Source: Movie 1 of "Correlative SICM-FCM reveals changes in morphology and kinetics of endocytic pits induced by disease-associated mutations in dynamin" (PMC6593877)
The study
The authors image living cells by scanning ion conductance microscopy (a glass nanopipette maps surface height without touching) together with fluorescence confocal microscopy at the pipette tip. They test how disease-associated mutations in dynamin 2 (DNM2), a GTPase involved in endocytic vesicle scission, affect single clathrin-coated pits.

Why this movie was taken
It is the normal-protein reference for the mutant movies. A live Cos-7 (monkey) cell is transiently transfected with wild-type DNM2 tagged with GFP. Left panel: surface height in grey, darker is lower and lighter is higher, so a pit in the membrane would look like a dark spot. Right panel: DNM2-GFP fluorescence (green) scanned over the same area. Pits wider than 100 nm are taken as clathrin-coated. About 9 distinct frames, bath about 28 °C; frame interval and scale are not given for the movie.

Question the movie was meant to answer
How does the membrane surface at a pit change over time, and when and where, if at all, does DNM2-GFP signal accompany it?

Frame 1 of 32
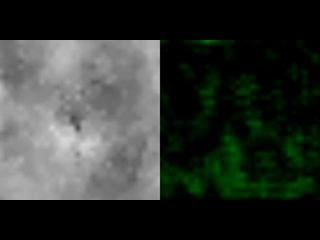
We are looking down on the upper plasma membrane of a living Cos-7 cell, where clathrin and its adaptors bend patches of membrane inward to take up receptors and cargo. Dynamin 2 is mostly known for the end of that process: from other work, it accumulates as the neck narrows, assembles into a helical collar and uses GTP hydrolysis to help cut the vesicle free, though smaller amounts can arrive earlier. The surface map shows only the pit's opening to the outside, so a closing pit may mean scission or flattening; a DNM2-GFP burst as it closes would favour scission. This wild-type cell sets the normal sequence against which the mutants are judged.

At this moment the membrane already has an open, elongated depression, with two deep lobes joined together at the edge of a raised fold. It could be one irregular pit or two neighbours, and without a scale or clathrin marker its coat is inferred. A smaller, shallower dip lies across the fold. DNM2-GFP forms no distinct spot over the main depression; its weak, patchy signal lies mostly beyond it, partly under the raised membrane, and probably includes cytosolic protein. The pit is therefore open without detectable concentrated dynamin, consistent with a stage before scission.

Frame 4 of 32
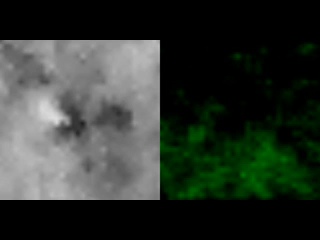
The cell has opened its surface further rather than sealed it. The central depression has broadened into a wide, irregular hollow with its deepest points on one side, and a second broad hollow has formed beside it, where only a shallow low area lay before. Clathrin assembly could be widening the main pit, but the ragged outline could equally mean merging pits or a cortex that is rearranging. So much of the surrounding relief has changed that I cannot be certain this is the same pit.

The membrane around the pit is being reshaped too: the fold that bordered it has subsided, and a steep bulge now rises on another flank, reaching the pit's rim. In other cells, actin-driven swellings beside pits can grow over and cap them (PMC5953504). This could be the start of one, or just a passing ruffle.

DNM2-GFP has spread more broadly through one side of the field, yet neither hollow carries a distinct spot. Its brightest part lies beyond both, around a third, much shallower low area. That signal is too diffuse to call recruitment; it could be cytosolic protein or how much cytoplasm lies in focus, but this site is worth following as well as the two pits.

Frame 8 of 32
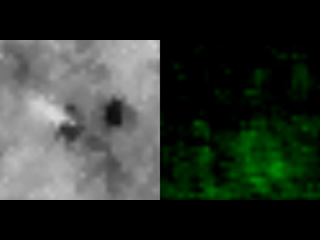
The two hollows are now taking different paths. The neighbouring one, broad and shallow before, has condensed into a compact, steep-walled pit that is now the deepest point on the surface, with only a shallow shelf left on its outer side. Its width at half depth shrank while it deepened, which is what a growing clathrin lattice would do as it curves a patch of membrane inward, although no coat marker confirms this.

The central pit is being divided. The bulge on its flank has persisted with its high edge hardly advanced, but a low bridge of membrane now runs from its tip across the opening, leaving a small remnant on one side and a larger hollow on the other. A bulge that stays put is more than a passing ruffle, and actin probably supports it. The bridge could be the beginning of a cap, but partial cover is not scission.

DNM2-GFP still marks neither pit. It has drawn together somewhat over the third, shallow depression beyond them, which has deepened into a trough, and its brightest point lies almost on the trough's low part. Dynamin may be gathering at a separate endocytic site there, although the signal is still weak and spread out.

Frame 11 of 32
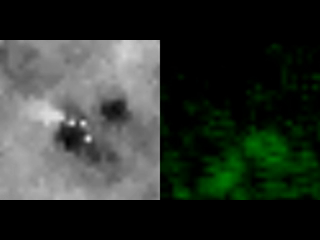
The central pit has deepened and widened on one side of the ridge, so the low bridge that divided it was not sealing it. The bridge has broken up and the small remnant on its other side has nearly filled, while the main hollow is now as deep as the neighbouring pit and continues into a furrow. The high part of the ridge has not moved. Growth of a coated patch could deepen the hollow, but cortical rearrangement or another pit joining through the furrow would also fit. Three tiny peaks stand on the rim, two of them along the line of the former bridge; they may be pipette spikes, so I would not read them as membrane buds.

The neighbouring pit stays open at much the same size, with somewhat less abrupt walls. It has stopped narrowing, and nothing suggests scission.

DNM2-GFP has gathered into two broad patches, one overlapping the outer furrow and the shallow trough it runs into, the other under raised membrane beyond the central pit. Both lie within the earlier diffuse pool and leave the deep pits without a distinct spot. Optical blur alone would make even a single dynamin collar look broad, so the size of the patches does not rule out local assembly; recruitment along the furrow and trough is possible but unproven.

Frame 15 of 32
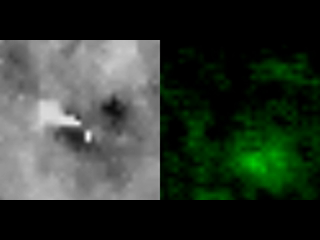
The cell is pushing the ridge out along the central pit's rim as DNM2-GFP concentrates nearby. The ridge's high edge, steady until now, has lengthened into a solid blade, leaving a narrower, shallower hollow below and a sliver of depression behind it. The blade and a separate peak lie about where the tiny rim peaks stood, so I was too quick to call those pipette spikes: small protrusions joining the ridge are plausible, though the pipette could also misread the same steep rim twice.

DNM2-GFP at the shallow trough beyond the pit has roughly doubled, to its brightest so far, while the patch under raised membrane has faded. The patch is centred about one pit width from the central opening, beside the furrow and over the third depression, which is still low. Dynamin is therefore probably assembling at the trough, on membrane drawn in there or with actin, which it can bind and bundle (PMC9127447). A burst serving the central pit would need a neck displaced sideways. The patch is about as compact as dynamin spots in the companion mutant movies, so its breadth may be mostly optical blur; this fits one assembly site but does not prove a scission collar.

The neighbouring pit keeps its depth and deep core with a more ragged outline, and no comparable DNM2-GFP.

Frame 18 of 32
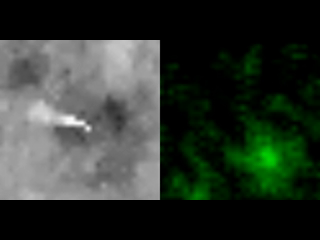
The cell is filling in or covering both pits. The ridge has drawn out into a thin, continuous blade along the central pit's rim, leaving only a small, shallow hollow beside it. The formerly separate peak now sits at the blade's tip, which supports a real protrusion, probably actin-driven. In other Cos-7 cells, swellings that cap pits are actin-dependent, and pits closed this way seldom reopen (PMC5953504); here the blade lies along the rim and I cannot tell cover from closure.

The neighbouring pit is still open but shallower and less sharply walled, so it may be relaxing or beginning to close; part of this fading could come from height scaling.

DNM2-GFP has drawn into a single bright focus without adding much signal: the patch holds about the same total and stays centred on the same spot, over the third, shallow low area beyond both pits. That low area is itself becoming shallower. Dynamin peaking while the membrane above it levels is the order expected of a closing pit, and here the protein and the surface change coincide in place. The depression is shallow and has no coat marker, however, so actin-linked dynamin or simple flattening also fits. Another shallow depression has become clearer beyond the ridge, without matching DNM2-GFP.

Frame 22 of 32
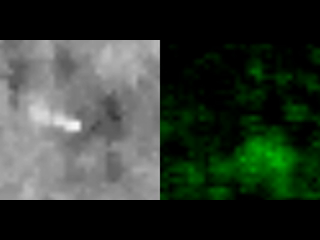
The central pit is now almost level with its surroundings, even though the ridge beside it has shortened and its tip has drawn back. Membrane uncovered by the tip shows only a faint dip, so the pit itself has probably closed or flattened rather than just being covered.

DNM2-GFP remains at the site beyond the pits. Its single bright focus has spread into several weaker maxima, but the total signal is nearly the same and still centred in the same place, so dynamin has rearranged there rather than left. Photon noise could create the small maxima. The patch gives no sharp burst at the central pit, so scission there remains unproven.

Beneath the patch, the broad low area has mostly risen, leaving a small, shallow depression still overlapped by DNM2-GFP. The overlap has held since the trough first deepened, which makes this the best-matched pair of protein and membrane change in the field. The remnant could be a pit nearing closure or a flattening dip. The neighbouring pit keeps a smaller deep core beside a shallow shelf, without matching DNM2-GFP, and shallow dips beyond the ridge are also rearranging without it.

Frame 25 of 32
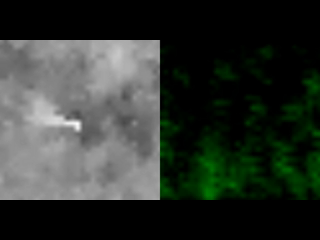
The cell has lost its DNM2-GFP concentration, and the shallow depression beneath it has levelled in the same interval. About four fifths of the signal at that site is gone, leaving faint fragments, while weaker signal elsewhere is unchanged, so local release of dynamin from membrane or actin explains it better than a general loss of focus or bleaching. In Cos-7 cells studied elsewhere, dynamin 2 peaks at pit closure and disappears within about 40 s (PMC5953504). The same order here, at one place, makes this depression the best candidate for a dynamin-assisted closure, although its shallowness and the missing coat marker leave flattening possible.

The central pit's former area stays nearly level. Its disappearance overlapped the dynamin concentration in time but lay beside it, so the link is weaker.

The neighbouring pit has lost its single deep core and become a scatter of small, shallow dips. Without a DNM2-GFP focus, that looks more like relaxation or remodelling than a detected scission event.

The ridge persists with a hooked tip, now flanked by small new hollows; its steep edge may exaggerate them. A weaker DNM2-GFP streak lies under level membrane, away from any pit.

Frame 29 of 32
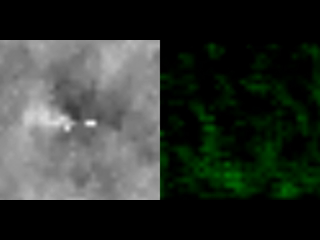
The cell is opening low ground again beside the ridge, where the central pit lay early in the movie. One of the small hollows at the ridge tip has deepened and widened into an irregular depression, while the hollow on the opposite side has become shallower. Its spread well away from the ridge makes real membrane sinking more likely than the edge effect I suspected. Its deepest point falls within the area of the early central hollow, so this may be renewed pit formation at a favoured site. In Cos-7 cells studied elsewhere some closed pits reopen close to where they closed (PMC5953504). The breadth and ragged outline also fit local loosening of the actin cortex.

The neighbouring pit's scattered dips have mostly levelled, leaving a shallow low area continuous with this depression, which continues to favour remodelling over a detected scission event.

The ridge has become blunt and irregular, its edge drawn back, with a separate peak ahead of it; it may be breaking up or rebuilding, as actin-supported protrusions do.

DNM2-GFP remains weak and fragmented, brightest under membrane away from the depression, and its former concentration site stays level. The hollow therefore deepened without detectable dynamin enrichment. That fits a stage before scission or a change unrelated to endocytosis, and cannot tell them apart, because some dynamin 2 normally reaches pits even before they bend inward (PMC5953504).

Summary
In Cos-7 cells, clathrin and its adaptors curve plasma membrane into pits, and from other work dynamin 2 assembles at the narrowed neck and helps cut the vesicle free. Frame interval is not given, so times are frame numbers; the file holds nine distinct images. At frame 1 the cell had a small, open, irregular central depression. By frame 4 a wider hollow lay there, with a second hollow beside it that became a compact, deep pit by frame 8. A low bridge of membrane divided the central pit at 8 but broke up at 11 as the pit deepened; the ridge on its flank stayed in place until it pushed out along the rim at 15 and 18. A third, much shallower trough lay beyond both pits. DNM2-GFP gathered loosely there from 8, roughly doubled by 15, was sharpest at 18, held its total at 22 and lost about four fifths by 25. That trough shallowed from 18 and was level by 25. The central pit was nearly level by 22. The neighbouring pit became shallower and scattered over 18 to 29 without its own dynamin focus. By 29 a depression had reopened near the ridge tip, where the central pit had been.

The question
Partly. The surface changes are clear: the central hollow widens (frame 4), is divided (8), deepens (11), then shrinks and levels (15 to 22). DNM2-GFP peaks at 15 to 22, during this shrinkage, and is dispersed by 25. However, the signal is centred about one pit width from the central opening. It matches the shallow trough better, in both place and time: it builds over low membrane, peaks as that membrane rises and disappears as it levels. That order fits dynamin-assisted closure there, and less securely at the central pit. The patch is about as compact as dynamin spots in the mutant movies, so its width argues neither for nor against a neck collar. The neighbouring pit fades without a matching focus. With one cell, sparse sampling and no clathrin marker, the movie cannot separate scission from flattening.

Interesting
First, a ridge extends along the central pit's rim as the pit disappears, and then its tip draws back. It may be an actin-driven protrusion that helps close pits, like the actin-dependent caps seen in other Cos-7 cells (PMC5953504). I am fairly sure it is real, but not of its cause, and a steep edge may distort its shape. Imaging an actin reporter alongside height, with and without Arp2/3 inhibition, would test this.

Second, the strongest DNM2-GFP lies over a shallow trough rather than either deep pit. The trough may be a third endocytic site whose narrow opening the pipette cannot follow, or dynamin may gather with actin or on a neck displaced sideways. Spots in one mutant movie sit close to their depressions, so a gross misalignment is less likely, though alignment could differ between sessions. My confidence is moderate for the overlap, low for the cause. Clathrin and actin markers, a cytosolic fluorophore and alignment beads would separate these.

Third, the neighbouring deep pit disappears without a DNM2-GFP focus. It may have relaxed abortively, used untagged dynamin or been cut between frames. My confidence is moderate for the absence, low for the reason. Faster imaging of genome-edited DNM2-GFP with clathrin and a pH-sensitive cargo would distinguish them.

